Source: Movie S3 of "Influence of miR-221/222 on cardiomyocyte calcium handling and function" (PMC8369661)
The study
The authors transfect cultured heart muscle cells with mimics of the microRNAs miR-221 or miR-222, or with a negative control mimic, and test calcium handling, contractile activity and the response to the β-adrenergic agonist isoprenaline.

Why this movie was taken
It is the baseline recording of a control culture, made before any isoprenaline was added. The cells were isolated from hearts of newborn wild-type C57BL/6J mice (postnatal day 0–2), transfected with the negative control mimic and filmed after about 7–8 days in culture, in Ringer buffer at 37 °C with no electrical pacing. The culture is a monolayer that also contains non-muscle cells such as cardiac fibroblasts. Single-panel brightfield view, unstained, with no fluorescent marker. The stated recording length is 30 s; the frames carry no clock or scale bar.

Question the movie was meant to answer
What spontaneous contractile activity, if any, does the control culture show without stimulation, where in the field, and at what frequency and regularity?

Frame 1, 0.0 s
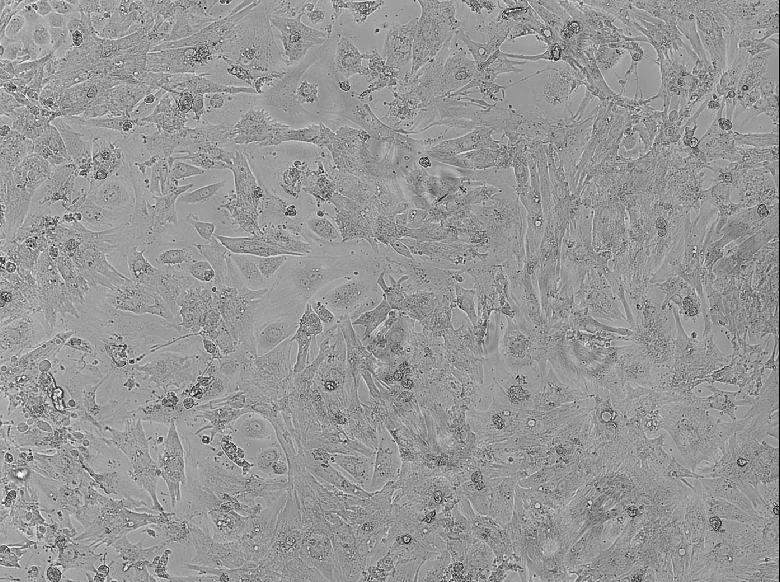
This culture is a patchwork of newborn mouse heart muscle cells and non-muscle cells, probably mostly fibroblasts, left to set its own rhythm. Neonatal cardiomyocytes can beat without pacing: in other work, pacemaker currents and calcium leaking from the sarcoplasmic reticulum bring the membrane to threshold, L-type channels admit calcium, ryanodine receptors release more, and the myofilaments shorten until SERCA and the sodium-calcium exchanger clear it. Gap junctions pass the depolarization on, so well-connected myocytes share one beat, while gaps or intervening fibroblasts can slow or isolate them. The control mimic should leave this machinery largely intact, and without isoprenaline the movie tests its intrinsic rate, regularity and reach.

At this moment the cells form a nearly continuous but uneven layer. Elongated, granular cells lie packed and aligned in the centre and right, probably including many myocytes, whereas broad, thin, clear-nucleated cells that look fibroblast-like spread through the sparser left side. Rounded, dark granular bodies scattered on top are probably dying or poorly attached cells. Thicker, slightly out-of-focus patches within the dense region may be piled-up myocytes and are candidate beating sites. Without stain, identity rests on shape, and one frame cannot show whether any cell is contracted or at rest.

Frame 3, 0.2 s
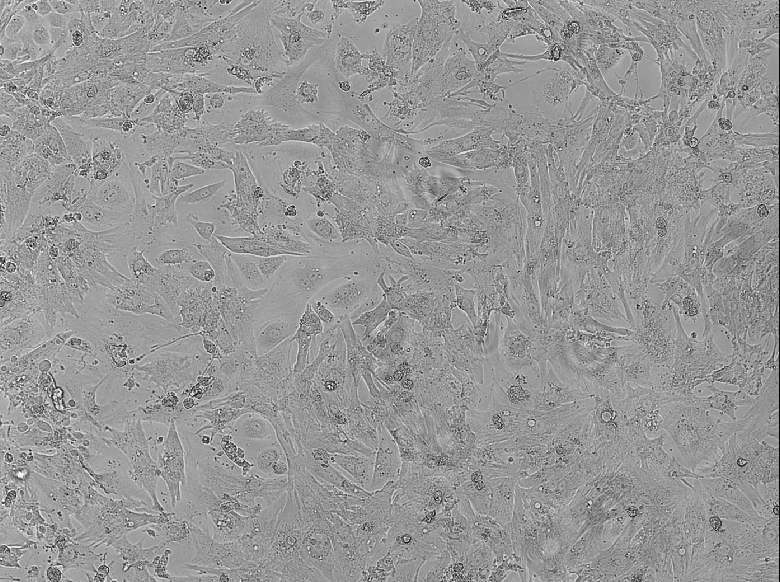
The culture is probably finishing a contraction as the recording opens. Between 0.0 and 0.1 s, granular cells in several places ease back by a very small amount, most clearly the aligned granular cells at the far corner of the sparser side and a group in the lower dense layer. From 0.1 to 0.2 s nothing further moves. The smooth, thin cells between these groups keep their outlines throughout, so the change belongs to particular cells rather than to a shift of the whole field.

This fits myocytes in late relaxation: in other work, SERCA and the sodium-calcium exchanger lower cytosolic calcium, cross-bridges detach, and the stretched surroundings pull the cell back to length. Several separate groups settling together suggests they shared one beat, though its upstroke came before the recording. The movement is small compared with cell size, and without seeing a full beat I cannot yet exclude a brief focus change in these thicker cells. No rate can be assigned.

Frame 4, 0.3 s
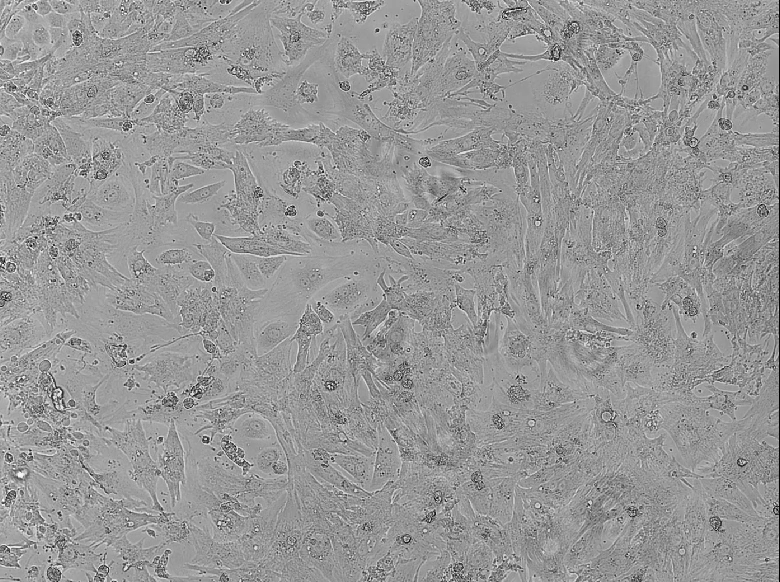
The myocytes are at rest over this further 0.1 s. In the dense region, the long parallel cells keep their edges and the bright gaps between them. The granules and the dark rounded bodies resting on the layer, which would be carried along if the cells beneath shortened, also stay in place, and the granular groups that eased back at the start do not move again.

Mechanical quiet has now lasted about 0.2 s. The cells are therefore more likely in diastole, with low cytosolic calcium and few active cross-bridges, than held mid-contraction. In other work this is when a pacemaker cell drifts toward threshold without visible movement. So short a pause says little about rate: even a culture beating more than once per second would rest this long between beats, and calcium could change without producing visible shortening.

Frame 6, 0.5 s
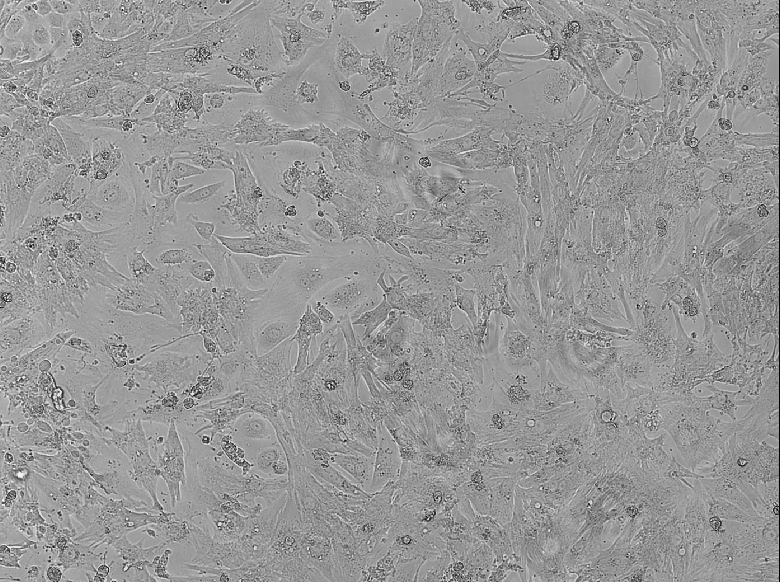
Myocytes across the culture contract together. At 0.4 s movement has barely begun, mainly in cells of the lower dense layer; by 0.5 s granular cells throughout the field have shortened. The strongest are the spiky-edged granular clusters on the sparser side, where a dark body at the edge of the field is carried inward, and the granular sheet in the lower centre. Weaker pulls run through the dense region, including the upper central thick patch, where dark streaks on the cells shift. Clear displacement covers at least a quarter of the field, while many smooth, clear-nucleated cells hardly move and the field as a whole does not shift, so this is active shortening rather than stage movement.

Shortening within about 0.1 s suits a calcium transient engaging cross-bridges. Its appearance in groups separated by quiet cells suggests that one electrical impulse reached them all, through continuous myocyte strands or through the cells between: in other cultures fibroblasts can connect myocytes electrically, though more slowly (PMC3123623). The moving cells are probably myocytes, so the sparser side is not purely fibroblast territory. Relaxation should follow if this is a beat.

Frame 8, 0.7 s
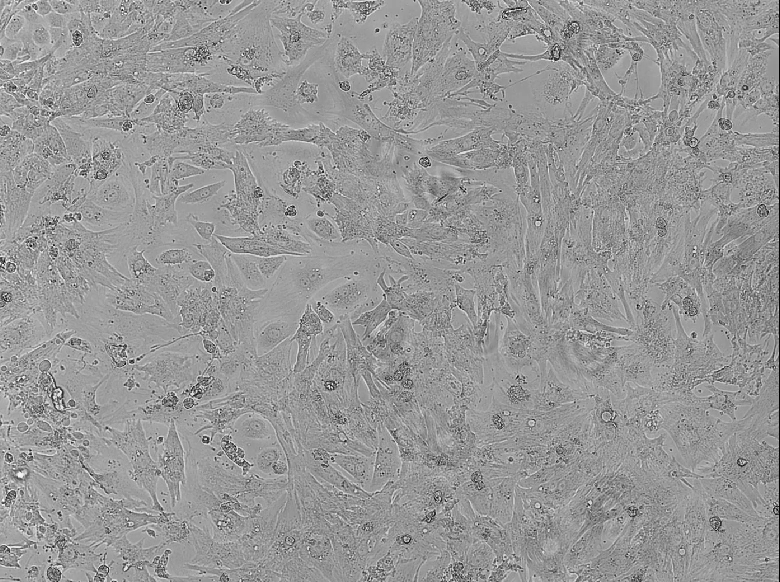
The contraction is relaxing across the whole culture. The granular, spiky-edged cells and the other groups stay close to their shortened shape at 0.6 s and are most of the way back by 0.7 s, and the dark body at the edge of the field moves back out with them. The return is uneven: the aligned granular cells at the far corner of the sparser side and the granular sheet in the lower centre are still visibly shortened, while many central cells have nearly settled.

This return confirms one spontaneous beat, shared by separate groups. Shortening stays above half its peak for roughly a quarter of a second, as expected when SERCA and the sodium-calcium exchanger clear calcium quickly at 37 °C. Groups that lag in relaxation may clear calcium more slowly, have a longer action potential, or recoil more slowly because of their attachments; brightfield cannot separate these. The smooth cells between the groups remain still, which supports their being non-muscle or quiescent. One beat gives no rate.

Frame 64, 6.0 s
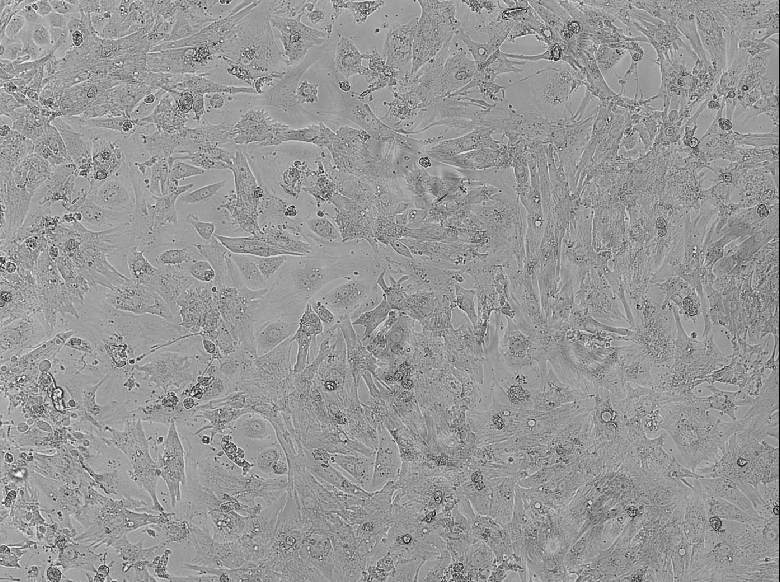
The culture beats spontaneously and repeatedly, with eight more contractions between 0.7 and 6.0 s. Each recruits the same granular groups on the sparser side, the dense region and the lower sheet, so they keep firing as one coupled network. Beats come about 0.66 s apart on average, near 90 per minute, with intervals from roughly 0.57 to 0.78 s. At 6.0 s the cells are almost fully relaxed from the latest beat, which peaked about 0.2 s earlier.

The steady repetition without pacing means that myocytes somewhere, inside or outside this field, reach threshold on their own and that the impulse captures the others each time. In other murine cultures, intervals also fluctuate from beat to beat (PMC9541716), probably through variable channel opening and calcium release; here about 0.1 s separates frames, so part of the spread is sampling. Shortening is small compared with cell length, probably because myocytes pull against firm attachments and non-contracting neighbours. The layer returns to the same resting outline after each beat, which argues against contracture.

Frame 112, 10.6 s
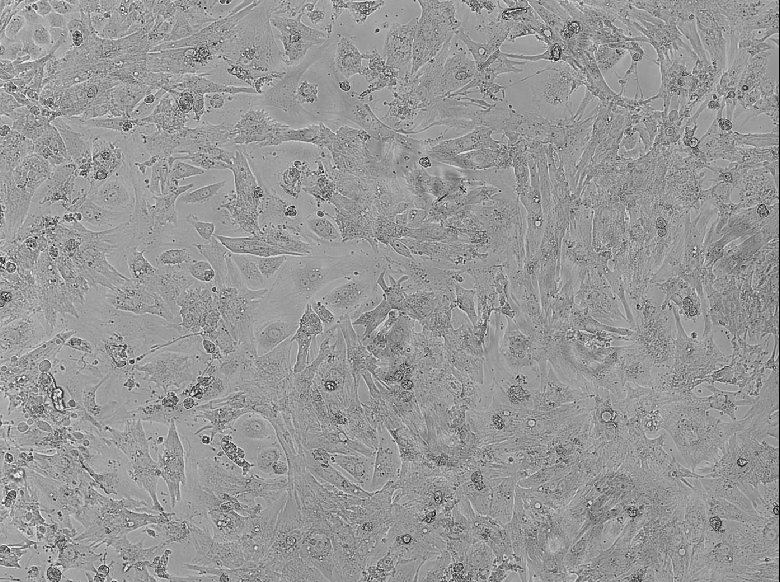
The culture keeps its rhythm, with seven contractions between 6.0 and 10.6 s at about 0.65 s apart, near 92 per minute. Intervals run from about 0.57 to 0.75 s, so the rate is essentially that of the earlier stretch. The last beat peaks about 0.2–0.3 s before the cells settle at 10.6 s. In the spiky-edged granular cluster beside the broad, smooth cells, granules and a dark body on its border are drawn inward and then return, while the nucleus and margin of the smooth neighbour barely move.

That contrast shows how the force is distributed: the sarcomere-bearing cells shorten, and thin neighbours either absorb little strain or are held by their own adhesions. Every group takes part in every beat, so the coupling between them does not visibly fail. Full relaxation between most beats indicates that calcium removal keeps up with this rate. It also argues against calcium overload, which would tend to leave cells partly shortened or twitching out of step.

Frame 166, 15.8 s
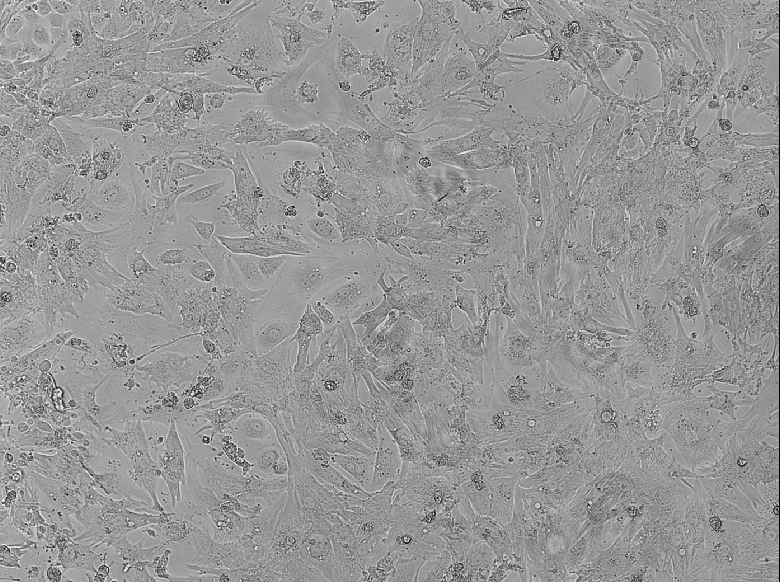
The myocytes beat eight more times between 10.6 and 15.8 s, again about 0.66 s apart, near 91 per minute. Each contraction moves the same groups and the size of the shortening is unchanged. At 15.8 s the culture is in late relaxation after a beat that peaked about 0.2 s earlier. Intervals still vary, from roughly 0.57 to 0.75 s, but no beat is clearly dropped and no group fires alone.

A stable mean rate with small beat-to-beat variation fits a single dominant pacemaker region capturing the network. In other work with mouse heart cells, clusters settle on a shared interval different from that of many of their isolated cells (PMC8178324), so this rhythm need not equal the intrinsic rate of the cells seen here. Unchanged shortening suggests that calcium release and reuptake are balanced from beat to beat. The movie does not show membrane voltage or calcium, so the pacemaker's identity remains open; it could also lie outside the field.

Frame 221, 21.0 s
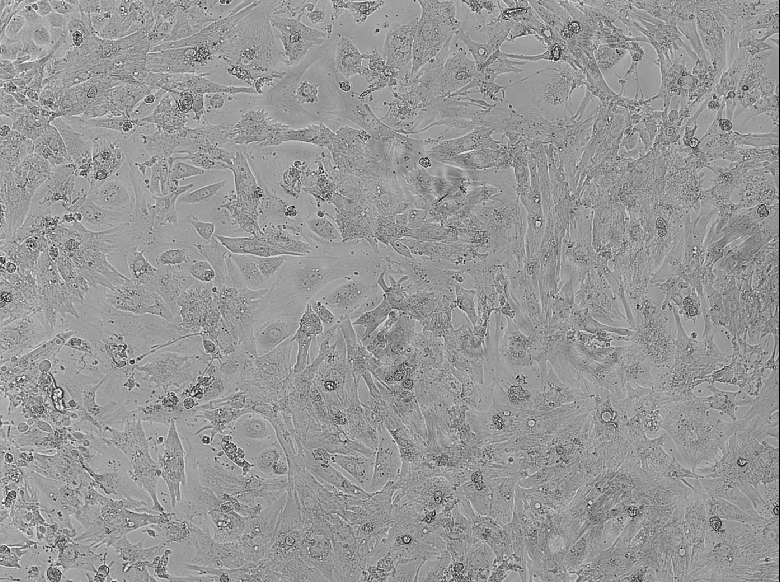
The culture now beats somewhat faster: nine contractions fall between 15.8 and 21.0 s, about 0.58 s apart on average, or near 103 per minute, compared with roughly 91 before. The shortening is as large as earlier and each contraction lasts about as long, so the time gained comes mainly from the resting phase. At 21.0 s the cells are partway through relaxation, about 0.2 s after the latest peak.

A shorter resting phase with an unchanged twitch suggests that pacemaker cells reach threshold sooner, rather than that contraction itself has changed. No agonist has been added in this recording, so the change is spontaneous drift or a response to conditions such as temperature, illumination or the fresh buffer; the movie cannot choose. In other murine cultures, rate fluctuates spontaneously, with runs of shorter intervals (PMC9541716). All groups follow the faster rhythm beat for beat, so coupling is still adequate. Slow texture changes in the thick patches are separate from these beats and may be focus drift.

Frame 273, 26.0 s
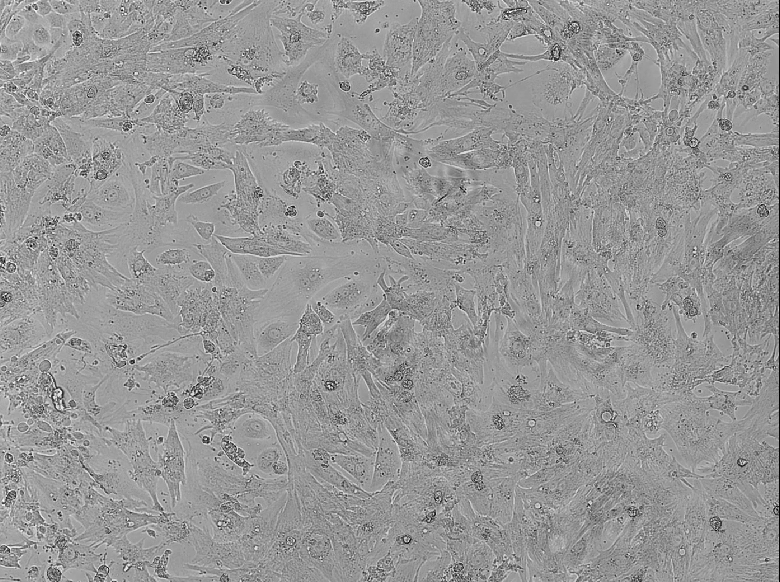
The culture continues to beat at the faster rate, with nine contractions between 21.0 and 26.0 s, about 0.55 s apart, near 109 per minute. One interval, just before the beat at about 23.6 s, is longer than its neighbours at roughly 0.67 s, and the next is about 0.5 s; the other intervals are about 0.5–0.6 s. All the contracting groups make this pause together, so it reflects the shared pacemaker or its exit into the network rather than a local block. At 26.0 s the cells are almost relaxed from the latest beat.

The beats remain strong at the shorter interval, so calcium reuptake and recovery of the channels still keep pace. The smooth, clear-nucleated cells remain nearly still, and the layer stays attached. This active, synchronous baseline is what an added β-adrenergic agonist would act on: in other cardiac cells, PKA signalling increases calcium entry and reuptake and speeds pacemaking. Such a test must allow for the spontaneous acceleration already present here.

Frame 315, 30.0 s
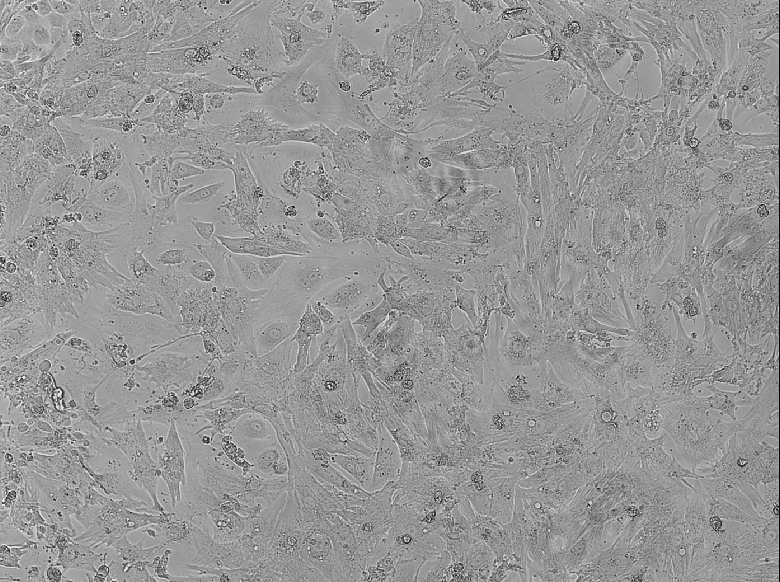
The culture ends the recording still beating. Seven contractions fall between 26.0 and 30.0 s, about 0.54 s apart, near 111 per minute; the last peaks at about 29.6 s and the cells are back at rest at 30.0 s. The same groups shorten together as at the start, and in the upper central thick patch dark streaks still shift with each beat and return.

Across the 30 s the field makes 49 contractions, about 1.65 per second or 99 per minute, rising from about 91 per minute in the first 10 s to about 111 in the last. The rhythm is fairly regular, and no contracting region clearly misses a beat or fires alone. This is a healthy, coupled baseline: pacemaker drive, conduction, calcium cycling and relaxation all work without stimulation. The smooth bulge in the thick patch looks different from the start even at rest, probably from focus drift or slow settling. Without an untransfected culture beside it, the rate cannot be attributed to, or cleared of, the control mimic.

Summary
Newborn mouse cardiomyocytes can fire without pacing: pacemaker currents and calcium cycling reach threshold, released calcium drives shortening, and gap junctions pass the impulse on. This control culture does so vigorously and as one network. It opens in the last part of a relaxation, contracts at about 0.5 s, and makes 49 contractions by 30 s. Granular groups on the sparser side, across the dense region and in the lower sheet shorten together, each twitch staying above half its peak for about a quarter of a second. Movements are small compared with the cells, and many broad, smooth, clear-nucleated cells between the groups hardly move; these are probably fibroblasts or quiescent cells. No contracting region clearly misses a beat or fires alone, and shortening does not weaken. The layer stays attached and relaxes between beats.

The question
The movie answers it. Spontaneous contraction is present over most of the field, strongest in the spiky-edged granular clusters and the lower central sheet, and weak or absent in the smooth cells. The mean rate is about 1.65 per second (99 per minute), rising from about 91 per minute in the first 10 s to 96 in the middle and 111 in the last. Intervals range from about 0.48 to 0.78 s, with a spread of about 10% within each third; part of that spread is sampling, since frames are about 0.1 s apart. The rhythm is synchronous and fairly regular, with slow acceleration. Brightfield shows shortening only, so pacemaker site, voltage and calcium are inferred, and one field cannot judge the effect of the mimic.

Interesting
First, groups separated by nearly still cells beat in step. Myocyte strands, or fibroblasts carrying current, could link them; in other work fibroblasts connect myocytes electrically but slow propagation (PMC3123623). Confidence in the synchrony is high, in the route low. Voltage imaging with troponin and connexin-43 staining would show the path.

Second, cells in the lower dense layer begin shortening about 20 ms before those on the sparser side, consistently across beats, so the impulse may enter from the lower dense side. A slower local rise of tension could mimic this delay, and it is shorter than one frame. Confidence is low to moderate; fast calcium or voltage mapping would decide.

Third, the rate climbs by about a fifth without any agonist, while twitch size and duration hardly change, so the resting phase shortens. Spontaneous pacemaker fluctuation, warming, light or recovery from handling could cause it. Confidence in the change is high if frame timing is even, in the cause low. Longer baselines with logged temperature, and sham additions, would test it and matter for reading any later isoprenaline response.

Fourth, relaxation is slower in some groups, notably the aligned cells at the far corner of the sparser side and the lower central sheet. Slower calcium removal, longer action potentials or mechanical recoil could explain it. Confidence is moderate; calcium imaging with traction force measurement would separate them. The slow texture change in the thick patches is probably mostly focus drift, since their beats persist.

